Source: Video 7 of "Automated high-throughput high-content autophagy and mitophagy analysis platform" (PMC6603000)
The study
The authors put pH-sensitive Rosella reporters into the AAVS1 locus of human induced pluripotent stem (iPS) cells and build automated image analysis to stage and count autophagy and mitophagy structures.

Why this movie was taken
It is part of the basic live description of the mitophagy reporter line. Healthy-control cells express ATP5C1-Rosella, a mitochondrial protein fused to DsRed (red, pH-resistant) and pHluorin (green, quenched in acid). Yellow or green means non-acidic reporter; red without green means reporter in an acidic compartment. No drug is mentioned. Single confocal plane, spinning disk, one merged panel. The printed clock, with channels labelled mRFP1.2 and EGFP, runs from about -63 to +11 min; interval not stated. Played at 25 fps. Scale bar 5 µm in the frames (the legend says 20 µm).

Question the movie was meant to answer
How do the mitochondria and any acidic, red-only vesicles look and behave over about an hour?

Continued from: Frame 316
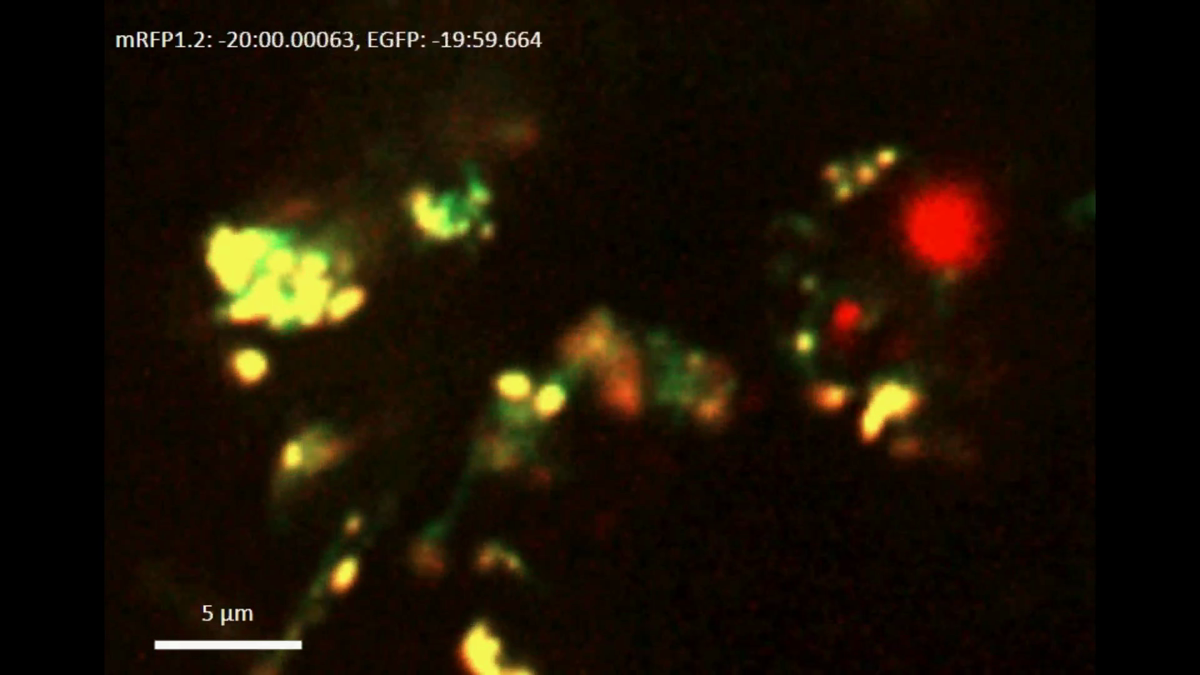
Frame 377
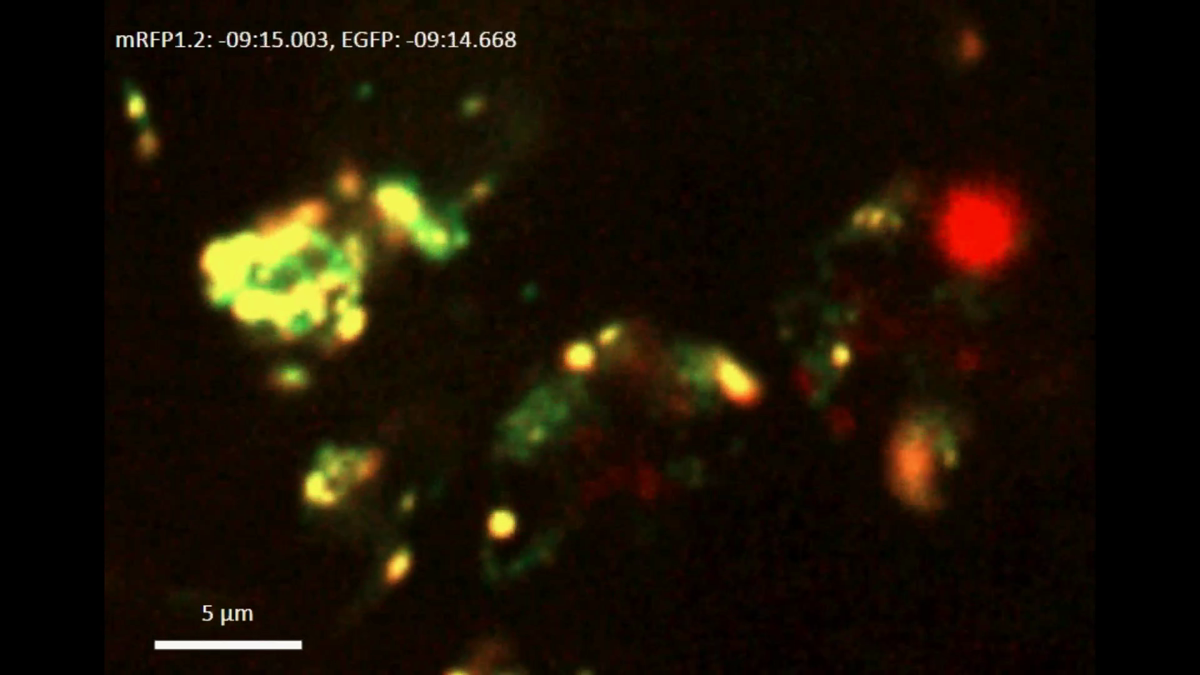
Mitochondria again meet each other and the acidic store without visible loss of pHluorin while sharp. The curved rod and its neighbour lie apart at -16:45, close into a V by about -14:15, and straighten end to end by -13:30 into what looks like one curved rod, about 3.5 µm long at -12:45. Fifteen seconds later they are folded into a V again, and two lobes remain distinct at -11:45. This favours two partners swinging on a joint, or a brief contact, over lasting fusion by mitofusins and OPA1. The pair then shortens and blurs into a DsRed-leaning haze. The central arch does much the same, so in this movie that colour often goes with defocus and is poor evidence of acidification.

A thin pHluorin-leaning tubule points at one side of the large compartment between about -16 and -12:30, and on the other side the end of the beaded arc touches its rim around -10:30, then sits clear with pHluorin intact: another contact without visible delivery.

Small DsRed-only bodies appear at the compartment's lower rim at -16:45 and -10:30 and between rod and compartment at -12:45. One about 1 µm wide then appears some 3 µm away within 15 s, a plausible step for a motor-driven mitolysosome if it is the same body. No fusion is seen. The large compartment recovers to about 3.7 µm, then blurs again, still quenched.

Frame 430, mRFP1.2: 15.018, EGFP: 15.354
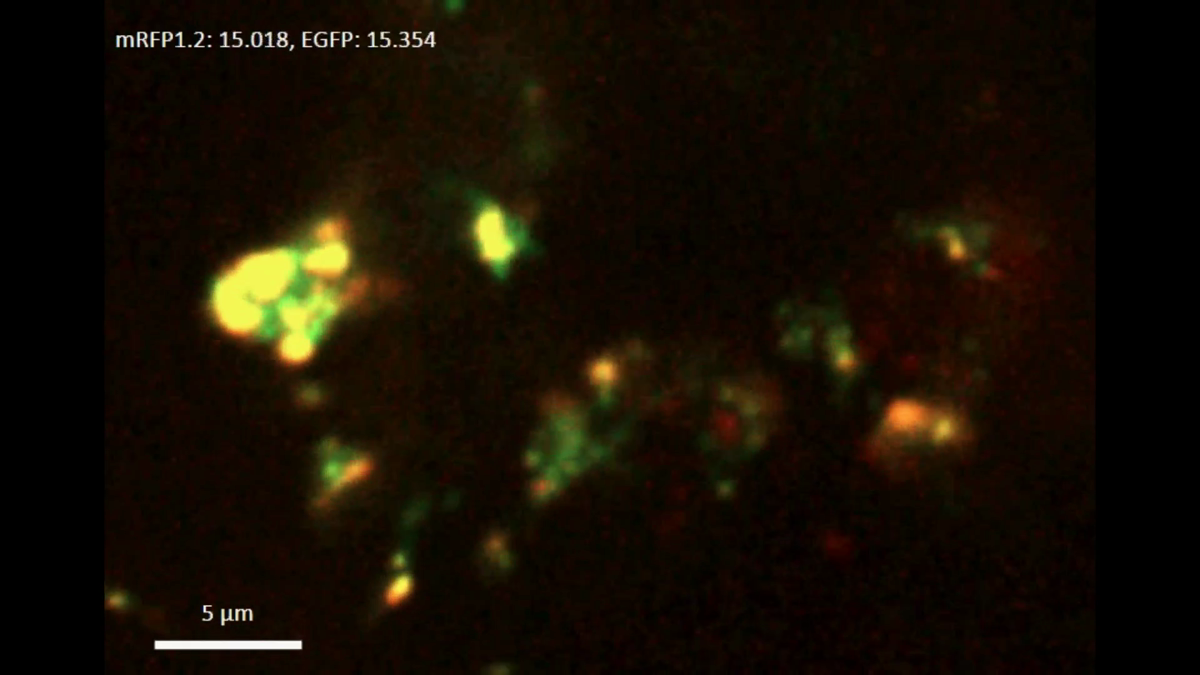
The acidic store slips out of view without any sign of losing its acidity. The large compartment is bright but blurred, about 3 µm wide, at -07:30, dims sharply by -06:15 and is now only a faint DsRed haze. Membrane rupture or release outside the cell should have let pHluorin brighten through it, and none is seen. By -04:00 a mitochondrial tubule with both signals lies along the edge of its haze, as expected if the compartment has moved above or below the plane. Neighbouring mitochondria blur too while the dense clump stays bright, suggesting local movement. A DsRed-only spot below it brightens at -07:30 and is gone by -06:15, probably a mitolysosome crossing focus.

The curved rod's DsRed-leaning haze resolves by -07:30 into a sharp crescent with both signals, so it was not committed to acid. By -04:00 a round body with pHluorin stands out at its end, and two bodies lie apart around -02:30, from fission, partners parting or partial defocus.

The dense clump's open centre closes as its mitochondria look rounder, and the adjacent cluster compacts and moves about 2–3 µm away. Both keep pHluorin, so this is rearrangement, not turnover.

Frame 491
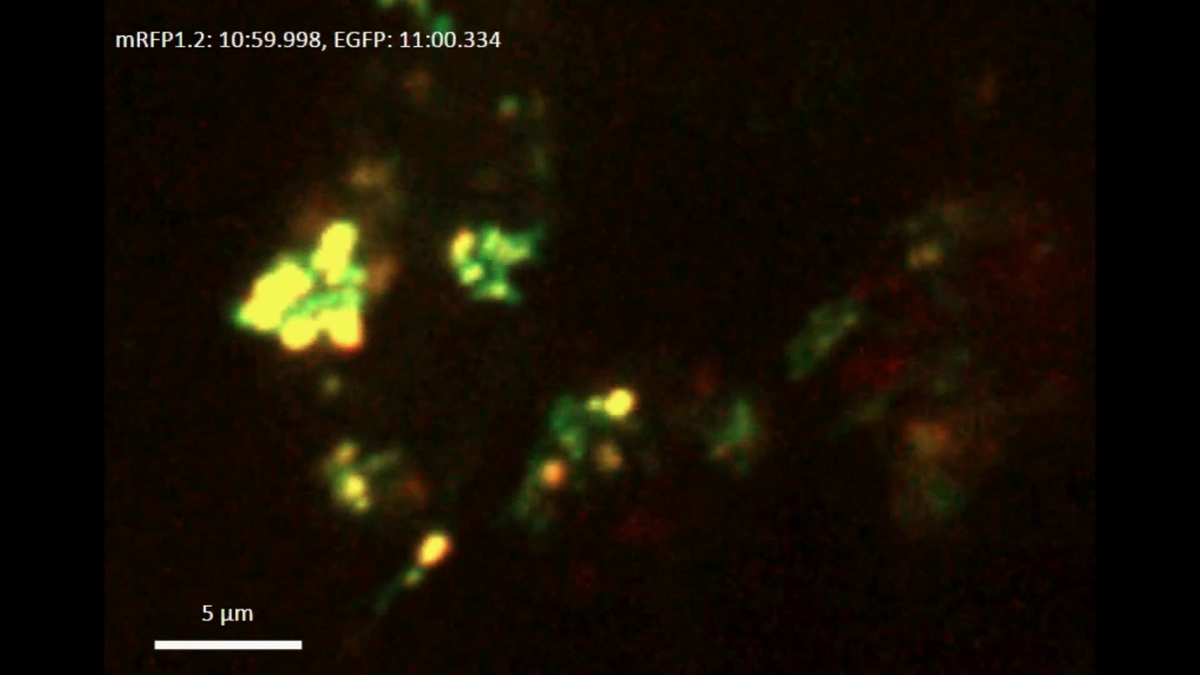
The mitochondria end the recording as they began it, regrouping while their matrices stay non-acidic, and the acidic store remains quenched whenever it can be seen. The large compartment returns at 01:45 as a blurred DsRed-only disc roughly 2 to 2.5 µm wide, fades, returns more faintly at 06:00, and fades again. Two returns support movement in and out of focus over rupture or release.

Between about 03:15 and 08:15, small DsRed-only bodies sit inside a curled, pHluorin-leaning part of the beaded mitochondrial arc. The arc keeps pHluorin, so this is close association of mitochondria with probable mitolysosomes, not visible delivery.

The compact cluster beside the dense clump loosens from about 03:45 into small beads and short tubules with strong pHluorin. The clump's gaps reopen too, so their earlier compaction was reversible, perhaps through changing motor and cytoskeletal tension. Below them, a rod shifts nearly 2 µm and ends as a bulb trailing a thin pHluorin-leaning tail, consistent with microtubule pulling.

In the central group, a DsRed-leaning bead now looks fairly sharp, but it retains pHluorin and its origin is unclear. Over 74 minutes, acidic bodies persist and touch mitochondria, but no complete passage from mitochondrion to acidic vesicle is demonstrated here.

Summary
Mitochondria in these human iPS cells carry ATP5C1-Rosella, so pHluorin and DsRed together mark a non-acidic matrix. After delivery to a lysosome, acid should quench pHluorin and leave DsRed. From the first frame (-63 min), most mitochondria carry both signals, while a DsRed-only compartment nearly 4 µm wide probably stores cargo from earlier mitophagy. Mitochondria moved, curled, clustered and parted throughout. One mitochondrion lay at the compartment's rim from about -51:30 to -45:45, fading and regaining bright pHluorin. On the other side, a small body touched it from about -42:45 to -39:15, the authors' "kiss and run", was gone by -38:00, and a body was back at the same place at -37:30; the beaded arc touched again around -10:30. A curved rod and its neighbour met and parted repeatedly between -46 and -12 min. The compartment stayed quenched while visible, although its cross-section narrowed and recovered. It dimmed after -07:30 and reappeared briefly at 01:45 and 06:00, most likely by moving in and out of focus. Several DsRed-leaning mitochondria regained pHluorin, weakening the case for their acidification. The clump and adjacent cluster compacted, then loosened by 11 min.

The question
The movie answers it partly. It shows clearly that mitochondria are mobile, change shape within minutes and mostly remain non-acidic. It also shows that a large acidic compartment can persist for about 55 minutes, as at -63, -49:45, -35:59 and -20:00, with smaller DsRed-only bodies appearing and disappearing, as at -35:59 and -20:00. Mitochondria touch the large compartment repeatedly, for minutes at a time, and part from it still carrying pHluorin. The movie does not show how acidic vesicles form: no mitochondrion is followed from enclosure to quenching. A single plane and unlabelled lysosomes leave fusion, uptake and vesicle identity unresolved, and one close-up cannot give a mitophagy rate.

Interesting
1. The DsRed-only compartment is unusually large for an apparently undrugged cell. In the wider view of this recording (Video S5), where the authors mark it "Mitophagy event", the other sharp DsRed-only bodies are mostly 1 to 2.7 µm wide. It could be an autolysosome that degrades DsRed slowly, or an engulfed remnant of another cell. I am fairly confident of its size and absent pHluorin, less so of its identity. LAMP1 labelling, a plasma-membrane marker and bafilomycin, which should restore pHluorin if acid quenches it, would test this.

2. Two mitochondria stayed at the compartment's rim for about six and three and a half minutes, if each is one object. In human neurons, mitochondria-lysosome contacts without fusion average about 88 s (PMC7985376). A large compartment in a crowded cytoplasm might hold contacts longer, or simply keep neighbours close. Confidence is high for close apposition, low for mechanism. Fast three-dimensional imaging with LAMP1, plus blocking RAB7 hydrolysis, which helps release such contacts, could distinguish them.

3. Thin tubules often lean toward pHluorin, while rounder bodies carry both signals strongly. They may contain newer reporter or a more alkaline matrix. Confidence is low, since focus and channel scaling contribute. Pulse-chase labelling of ATP5C1 and pH clamping with ionophores would separate protein age from pH.

